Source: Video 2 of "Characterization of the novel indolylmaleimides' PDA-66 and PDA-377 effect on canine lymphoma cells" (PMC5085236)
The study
The authors expose two canine B-cell lymphoma lines, CLBL-1 and CLBL-1M (a daughter line obtained by growing CLBL-1 in immunodeficient mice), to two arylindolylmaleimide compounds, and examine proliferation, metabolic activity, cell death, morphology and gene expression.

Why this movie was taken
It is the solvent control for the live imaging of morphology. CLBL-1M cells were cultured with 0.1 % DMSO and no compound; the companion movie shows CLBL-1M with 2.5 µM PDA-66. Cells were seeded at 5 × 10^4 per well in a 96-well plate and kept at 37°C, 5 % CO2 on an inverted microscope. Single panel, greyscale transmitted light, no fluorescent marker. The methods give one picture every 15 min; the caption says 36 h of monitoring (the 135 frames would cover slightly less). No clock is printed. Scale bar 75 µm.

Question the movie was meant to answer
How do the number, shape and arrangement of CLBL-1M cells behave over time in solvent alone, as a reference for compound-treated cells?

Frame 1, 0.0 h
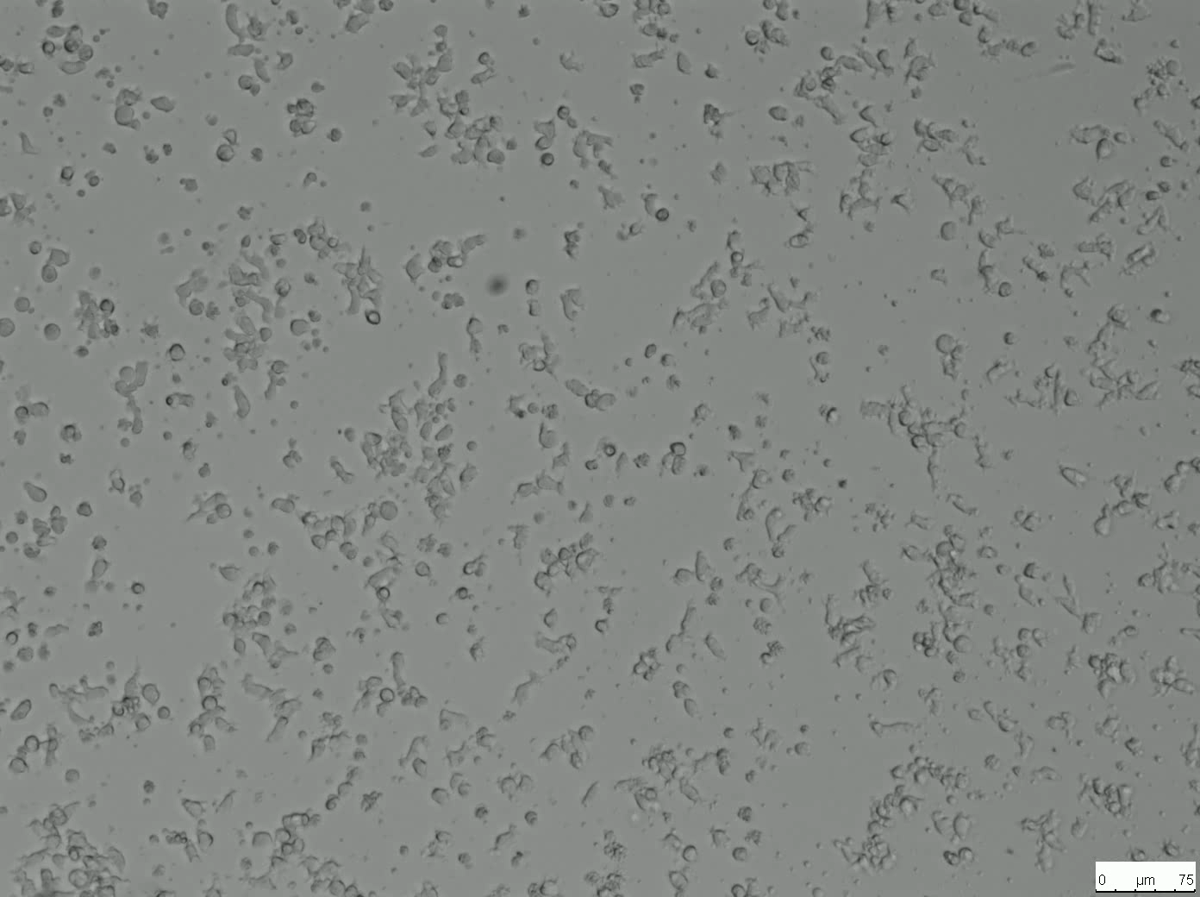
This well holds CLBL-1M cells, malignant canine B lymphocytes that normally grow loosely, without the firm attachment of an epithelium. Lymphoid cells like these can polarise: actin pushes out a leading edge while myosin contracts a trailing tail, so they crawl, collide and stick through surface adhesion molecules. To divide, they generally retract, round up and build a microtubule spindle. Here they receive only 0.1 % DMSO, so the movie probes how they move, aggregate, multiply and die without the indolylmaleimide, setting the baseline for PDA-66.

At the start, the population is sparse and mixed in state. Many cells are already polarised, drawn out into wedges, tails or ruffled extensions, which suggests active cytoskeletons and some grip on the plastic or on neighbours, although one frame cannot show migration. Others are smooth and round, roughly 10–15 µm across; these could be resting, newly settled or preparing to divide. Cells already touch in small irregular clumps and short chains, with wide empty ground between them, so there is ample room to expand. Smaller, knobbly bodies and fine particles lie among them, probably dying cells and fragments carried over from culture, so some death precedes any long exposure to solvent.

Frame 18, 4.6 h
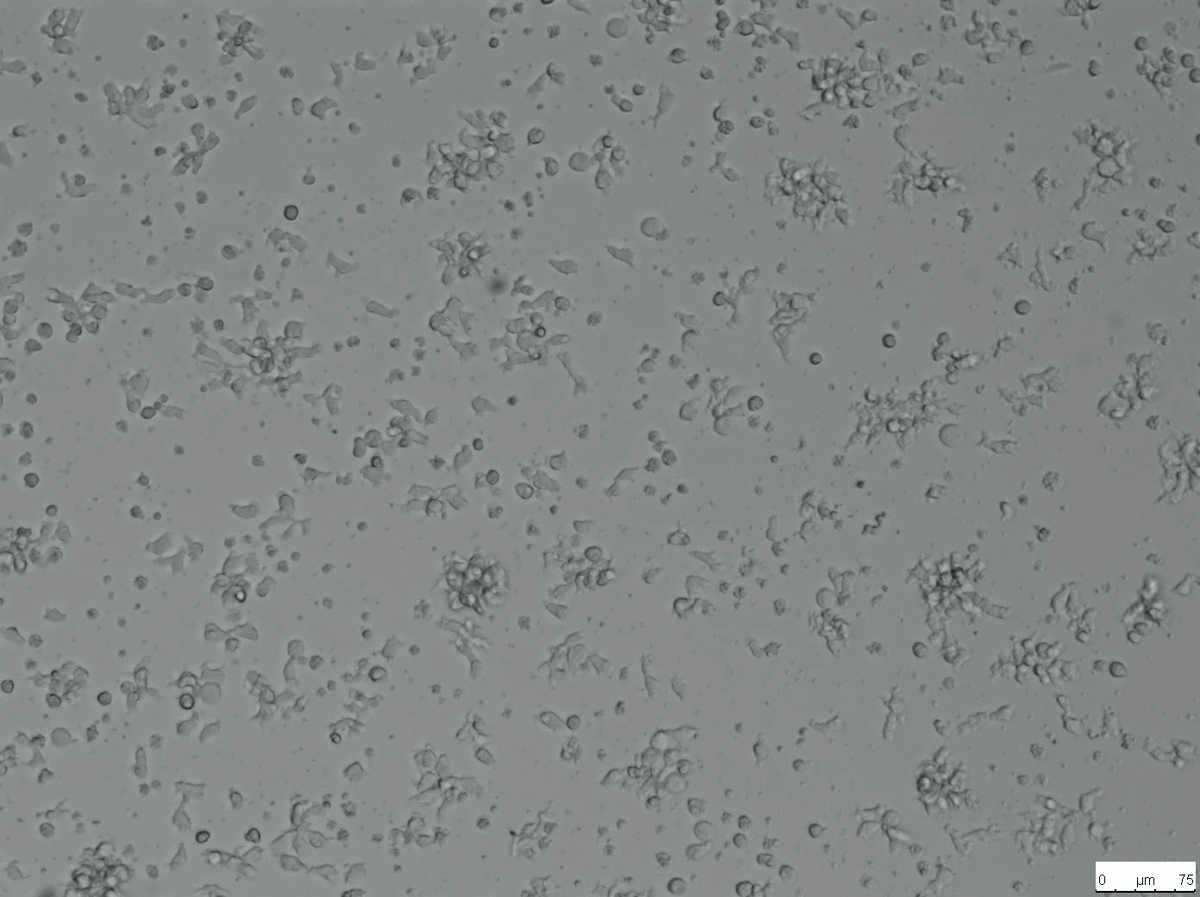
The CLBL-1M cells are gathering themselves into aggregates. Loose chains and patches have drawn together over about four hours, with compact clusters becoming clear from 2-3 h, and by now many form rosettes: rounded cells piled in the middle, elongated cells radiating from the rim. The clusters stay fluid, changing outline and neighbours between time points, so contacts seem to form and break while cells keep crawling. This supports the earlier inference of active cytoskeletons.

Motility plus adhesion explains this better than growth, since the area covered by cells has hardly changed while much of the ground between clusters has thinned out. Division does occur: a smooth, swollen sphere seen until 1.6 h is two touching cells by 1.9 h, and another splits between 3.2 and 3.5 h. But this line doubles only about every 26 h and normally grows as floating clumps (PMC3386195). In other B-cell lines, LFA-1 binding ICAM-1 drives such clumping; CLBL-1M cells carry CD11a, the LFA-1 alpha chain (PMC3386195), so this is plausible but untested here. Solvent alone therefore permits shape change, movement, adhesion and division, with no obvious wave of death.

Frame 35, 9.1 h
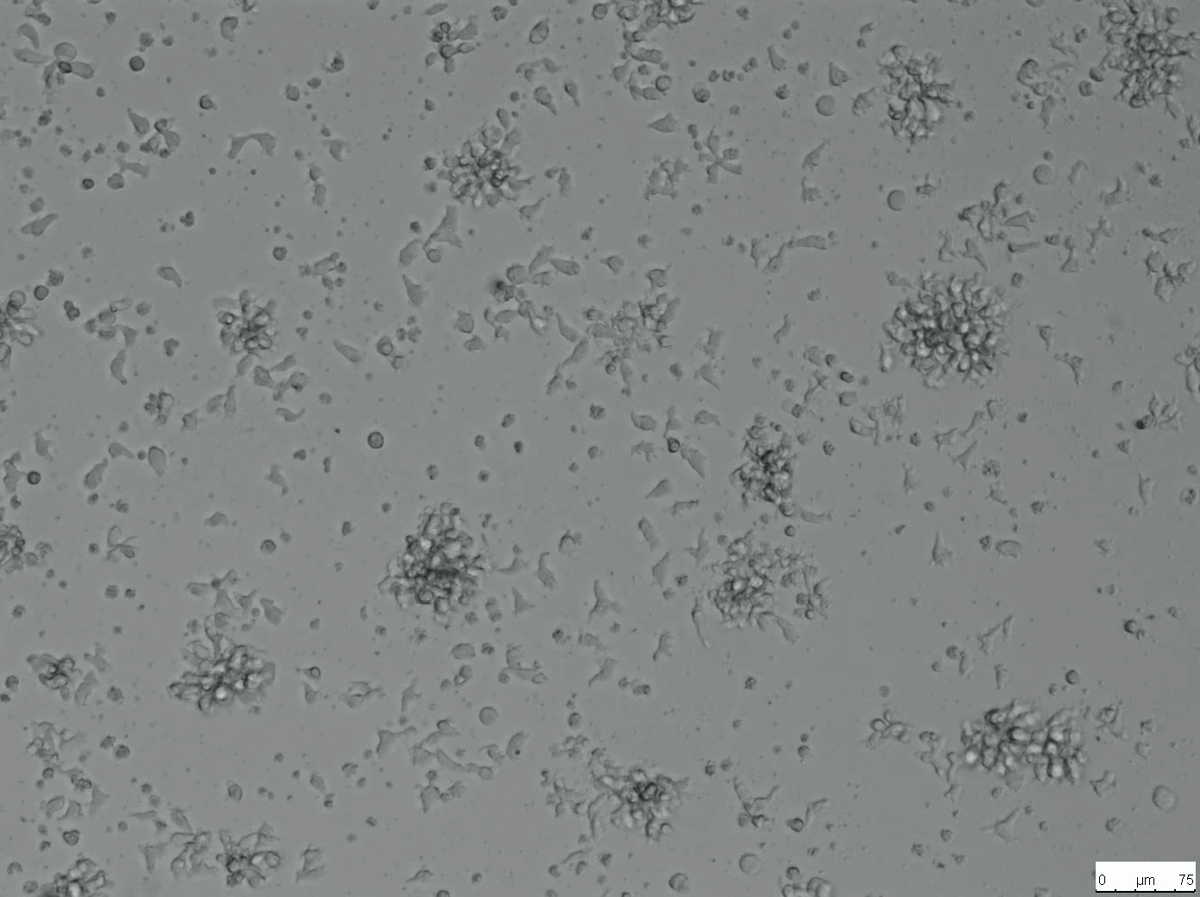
The CLBL-1M aggregates are coarsening into fewer, larger and more compact clusters, mainly by fusion. Two neighbouring central rosettes join within about 50 minutes, a touching pair on the right pulls into one compact body between 7.0 and 7.3 h, and two rosettes near the lower edge, still apart at 8.9 h, form a two-lobed mass by 9.1 h. The right-hand mass, now the biggest at roughly 90 µm across and heaped into several layers, captures a loose group beside it at about 7.5 h, which draws it into a bar until 8.3 h, then rounds up by 9.1 h.

Such relaxation resembles a liquid droplet, as expected if mobile cells keep swapping neighbours to maximise mutual contact. Smaller rosettes hold less firmly: one in the centre thins to a loose spray of cells after 7 h. Whole clusters also shift position, probably pulled by crawling rim cells, though medium currents could contribute.

Division feeds the loose population too. On the left, a tailed cell rounds up at 6.7 h, swells into a smooth pale sphere by 7.0 h, is two small touching cells at 7.3 h, and these elongate again from 7.5 h. Widespread rounding or fragmentation is still absent in solvent.

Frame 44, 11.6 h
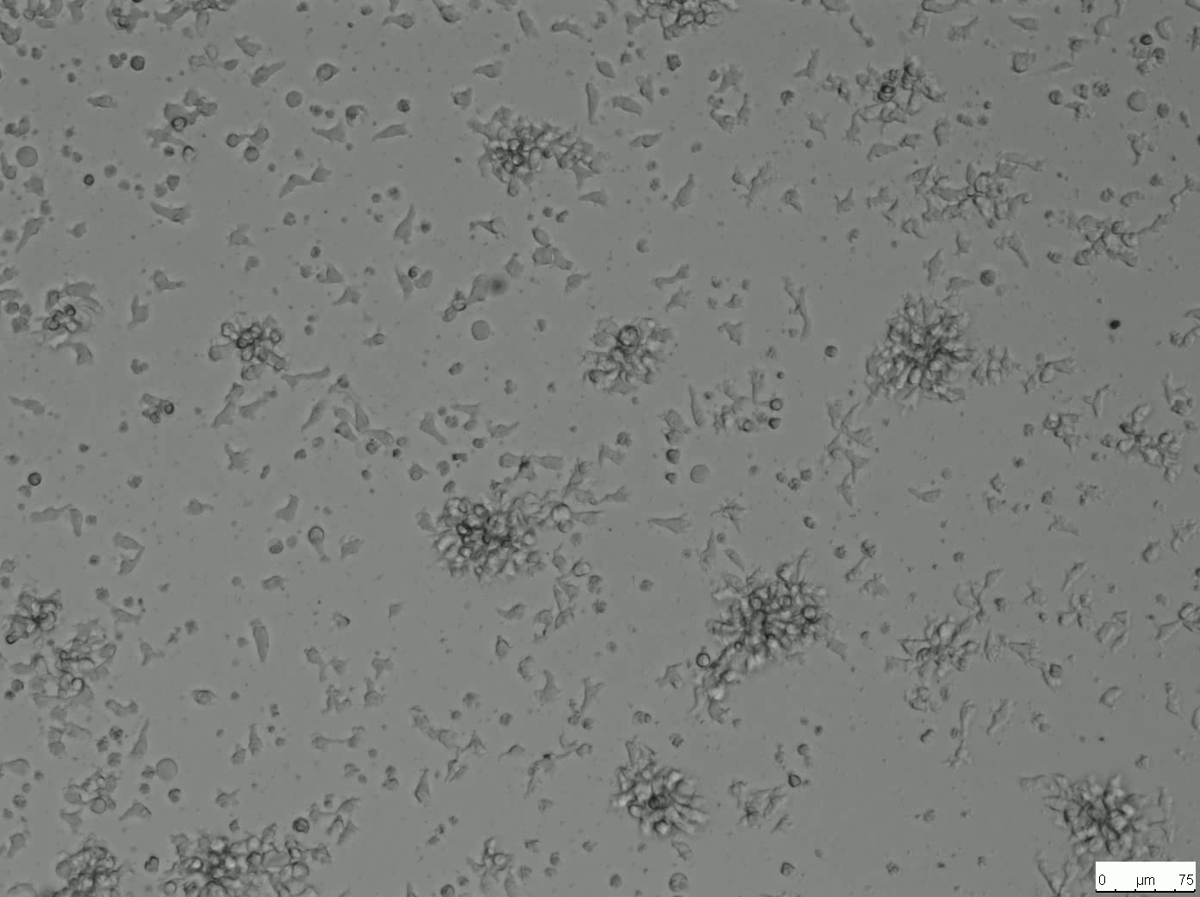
The CLBL-1M aggregates keep coarsening, and they prove to be mobile, open assemblies. The paired clusters right of centre fuse by 9.7 h and are one compact mass by 9.9 h, while the two-lobed mass lower down has already pulled into one body by 9.4 h. Such fast relaxation fits cells trading neighbours under cortical tension and adhesion, as suggested before.

The cluster left of centre travels about 100 µm between 10.7 and 11.3 h, then partly returns by 11.6 h and engages a loose group of cells. Nearby clusters do not share this path, which rules out a shift of the whole field. Coordinated pulling by rim cells is possible, but a weakly anchored mass could also be carried by local currents.

Compaction is reversible: the central rosette that had loosened earlier re-forms, whereas the largest cluster now has a frayed rim trailing cells. New small rosettes arise from polarised cells. Loose cells also divide: at upper right, a sphere that keeps its shape from 9.1 to 9.7 h is two cells at 9.9 h, and both are stretched out and parting by 10.5 h. No wave of death appears.

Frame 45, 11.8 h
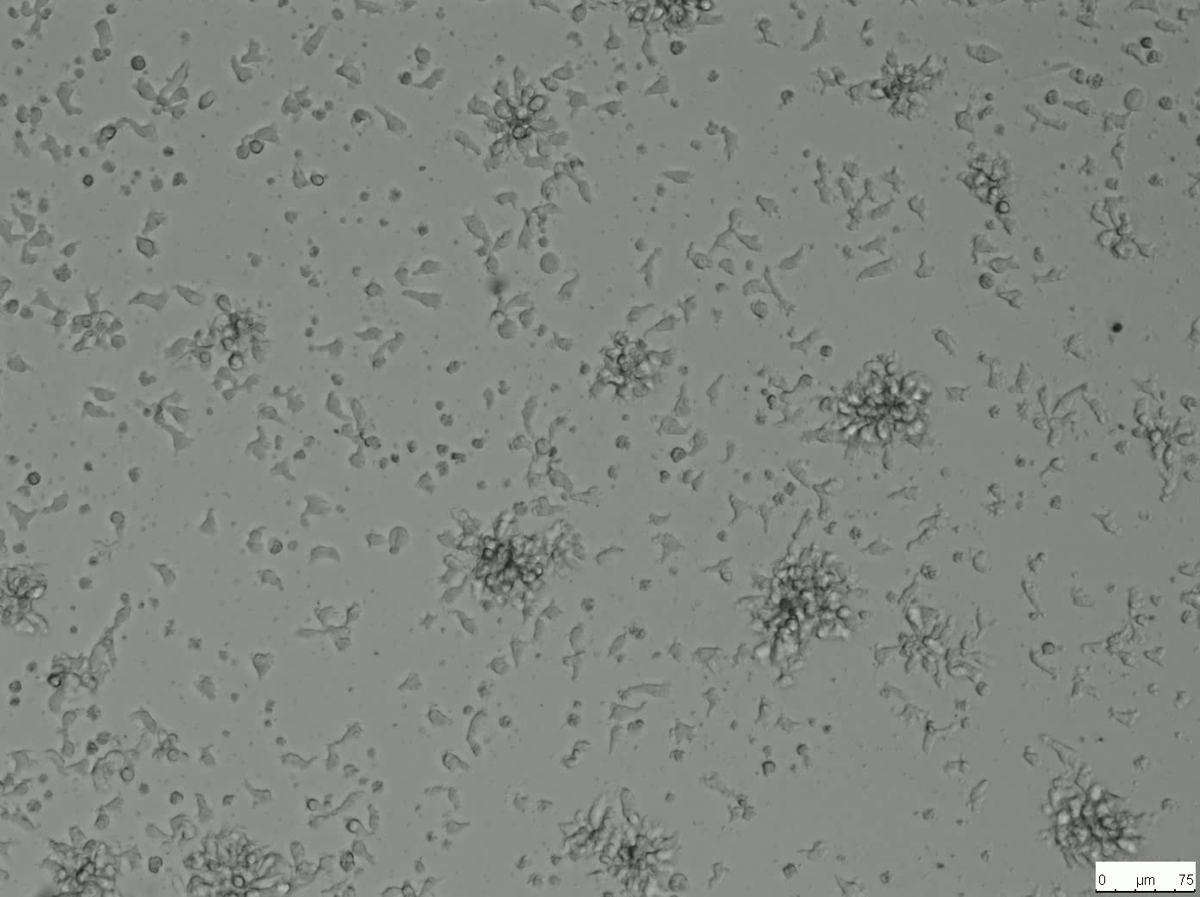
The CLBL-1M clusters are crawling as units and remodelling within a single 15-minute interval. The mass right of centre shifts about 50 µm toward the bottom left, while the largest cluster moves the opposite way, to the right, and draws in much of the trailing cells noted at 11.6 h. At a few micrometres per minute, this is within the range known for lymphocyte crawling.

Several isolated round bodies stay in place while clusters and polarised cells rearrange around them. This favours active traction over the local currents I kept open earlier, although bodies stuck to the plastic would also resist flow. Rim cells probably grip and pull while adhesion and contractility keep the cores together.

Cohesion remains a balance: the upper-left cluster becomes a tidier rosette, whereas the one at the lower centre spreads into two lobes. Upper right, a loose rosette gives way to a small compact cluster and scattered cells. Solvent still causes no obvious rise in death.

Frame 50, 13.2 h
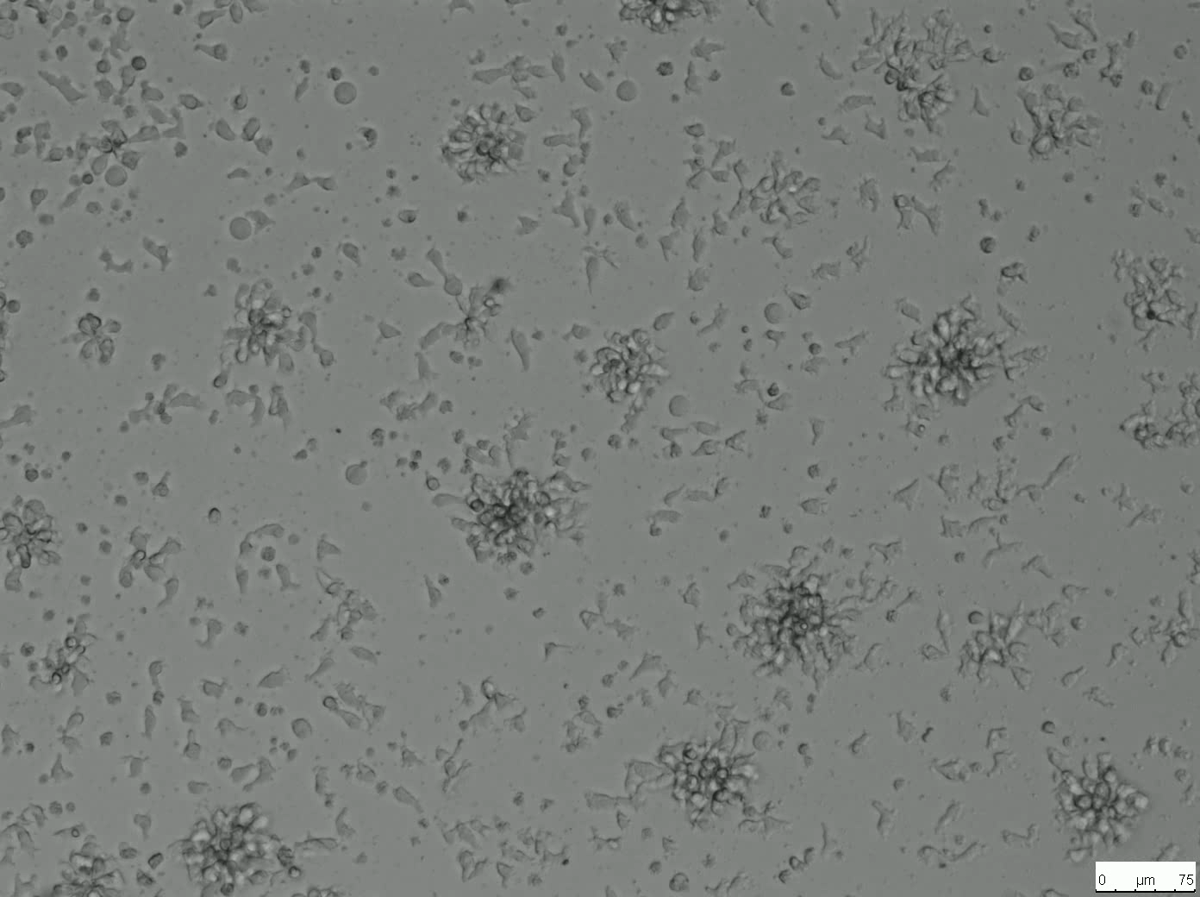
The CLBL-1M clusters keep migrating and changing shape with little lasting direction. The mass right of centre reverses its earlier move and shifts about 65 µm toward the upper right, while the cluster left of centre goes down, then back up past its start. The lower-centre aggregate pulls its two lobes into one by 12.1 h and ends about 80 µm up and to the right. Such unsynchronised reversals suggest a shifting tug-of-war among rim cells, with no common current or gradient.

Cohesion still fluctuates: the largest cluster tightens by 12.6 h, then splays out elongated cells, probably as rim traction outweighs contraction. At upper centre, scattered polarised cells gather into a new loose rosette.

Large, smooth, pale spheres, 15-17 µm across, are more numerous among the single cells, roughly eight against three. Most are probably in mitosis: one such sphere, present at 11.8 and 12.1 h, gives way at 12.4 h to two smaller cells pressed together, and others arise within one or two time points from cells that were tailed or wedge-shaped. Widespread fragmentation is still absent.

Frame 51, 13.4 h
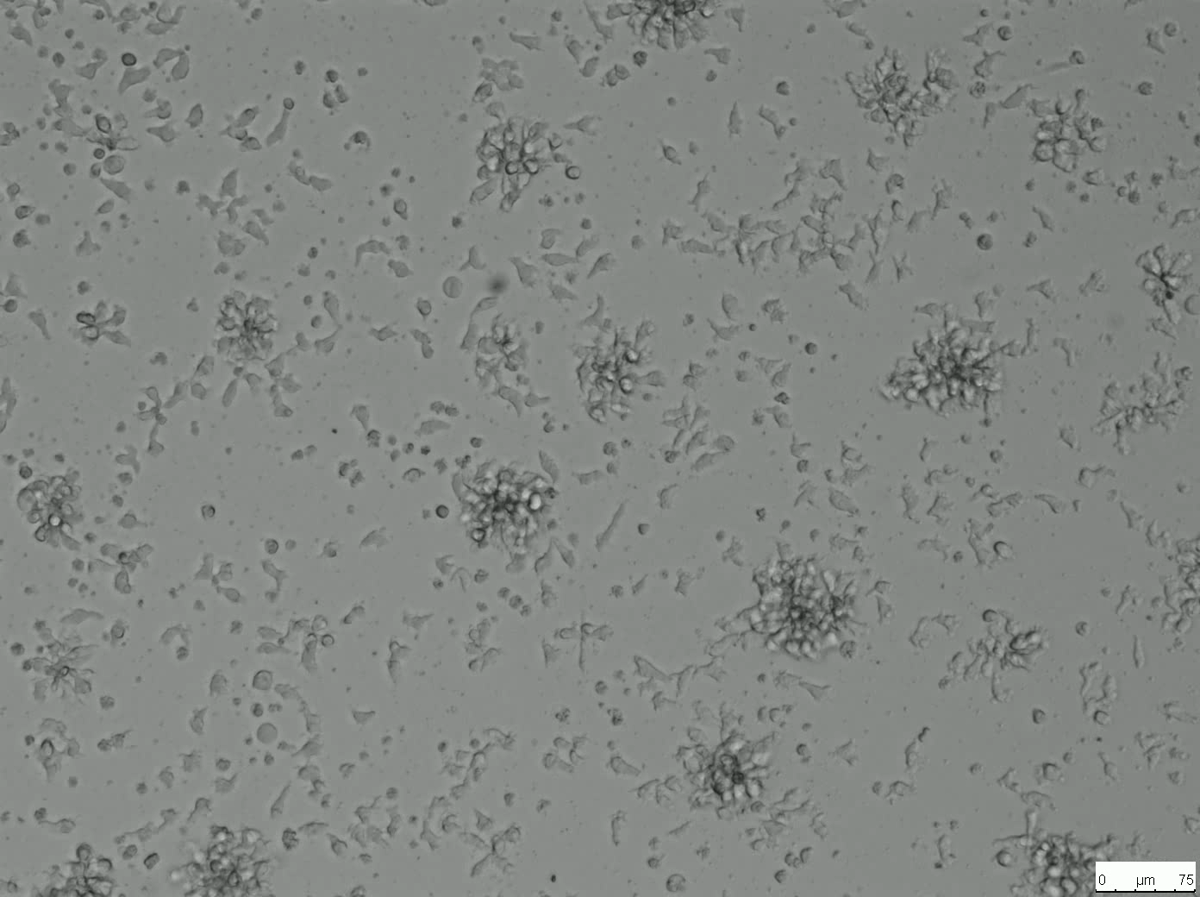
The CLBL-1M clusters keep switching between spread and contracted states, and 15 minutes is enough to reverse one. The largest cluster, splayed at 13.2 h, has pulled in most of its radiating cells on the right and become a denser heap of rounded cells, with a few elongated cells still trailing at lower left. Rim cells probably lost their grip or retracted as actomyosin contraction and cell-cell adhesion regained the upper hand.

The opposite happens at upper centre, where the newly gathered loose rosette opens into a flat band of polarised cells, so small groups still lack a cohesive core. Left of centre, a straggling group draws into a small rosette, while the lower-right cluster shifts roughly 60 µm down and left.

Large pale spheres fall back to about three or four because some have just divided: near the upper edge, two spheres of 13.2 h are each replaced, in the same place, by a pair of smaller, closely apposed cells. Mitotic rounding therefore ends in cleavage within one time step, and solvent leaves the loose cells able to complete division. I see no burst of fragments.

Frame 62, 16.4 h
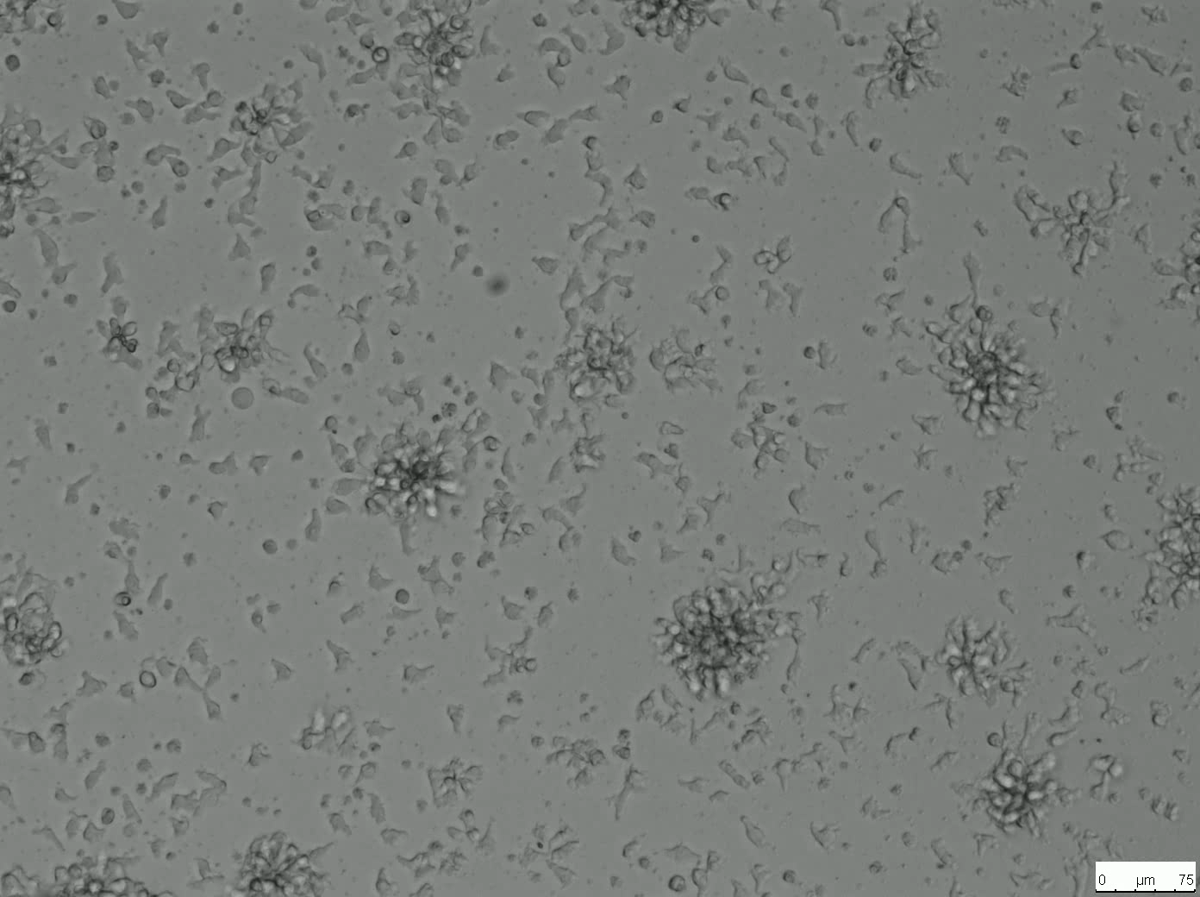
The CLBL-1M aggregates coarsen by outright fusion, in the clearest case so far. The large cluster right of lower centre and its neighbour below converge by 14.0 h, join into a two-lobed bridge by 14.5 h, and form a single mass roughly 100 µm across by 15.0 h. It elongates slightly at 15.9 h, then rounds again. Such rapid merging suggests that rim cells bridge the gap, then adhesion and cortical contraction let both cores intermix, though individual cells cannot be followed through the pile.

Smaller groups stay reversible: the upper-centre band and the little rosette left of the central cluster disperse, while the loose lower-right group stretches into a chain around 15.0 h and is a tidy rosette by 16.4 h. Large aggregates persist, probably because more cells have neighbours on all sides. They still wander; the left-of-centre cluster drops and climbs back while drifting left.

Single cells remain mostly polarised, with a few rounding to divide: one sphere becomes a pair between 14.2 and 14.5 h, another between 15.9 and 16.1 h. I see no death wave in solvent; divisions inside the piles stay hidden.

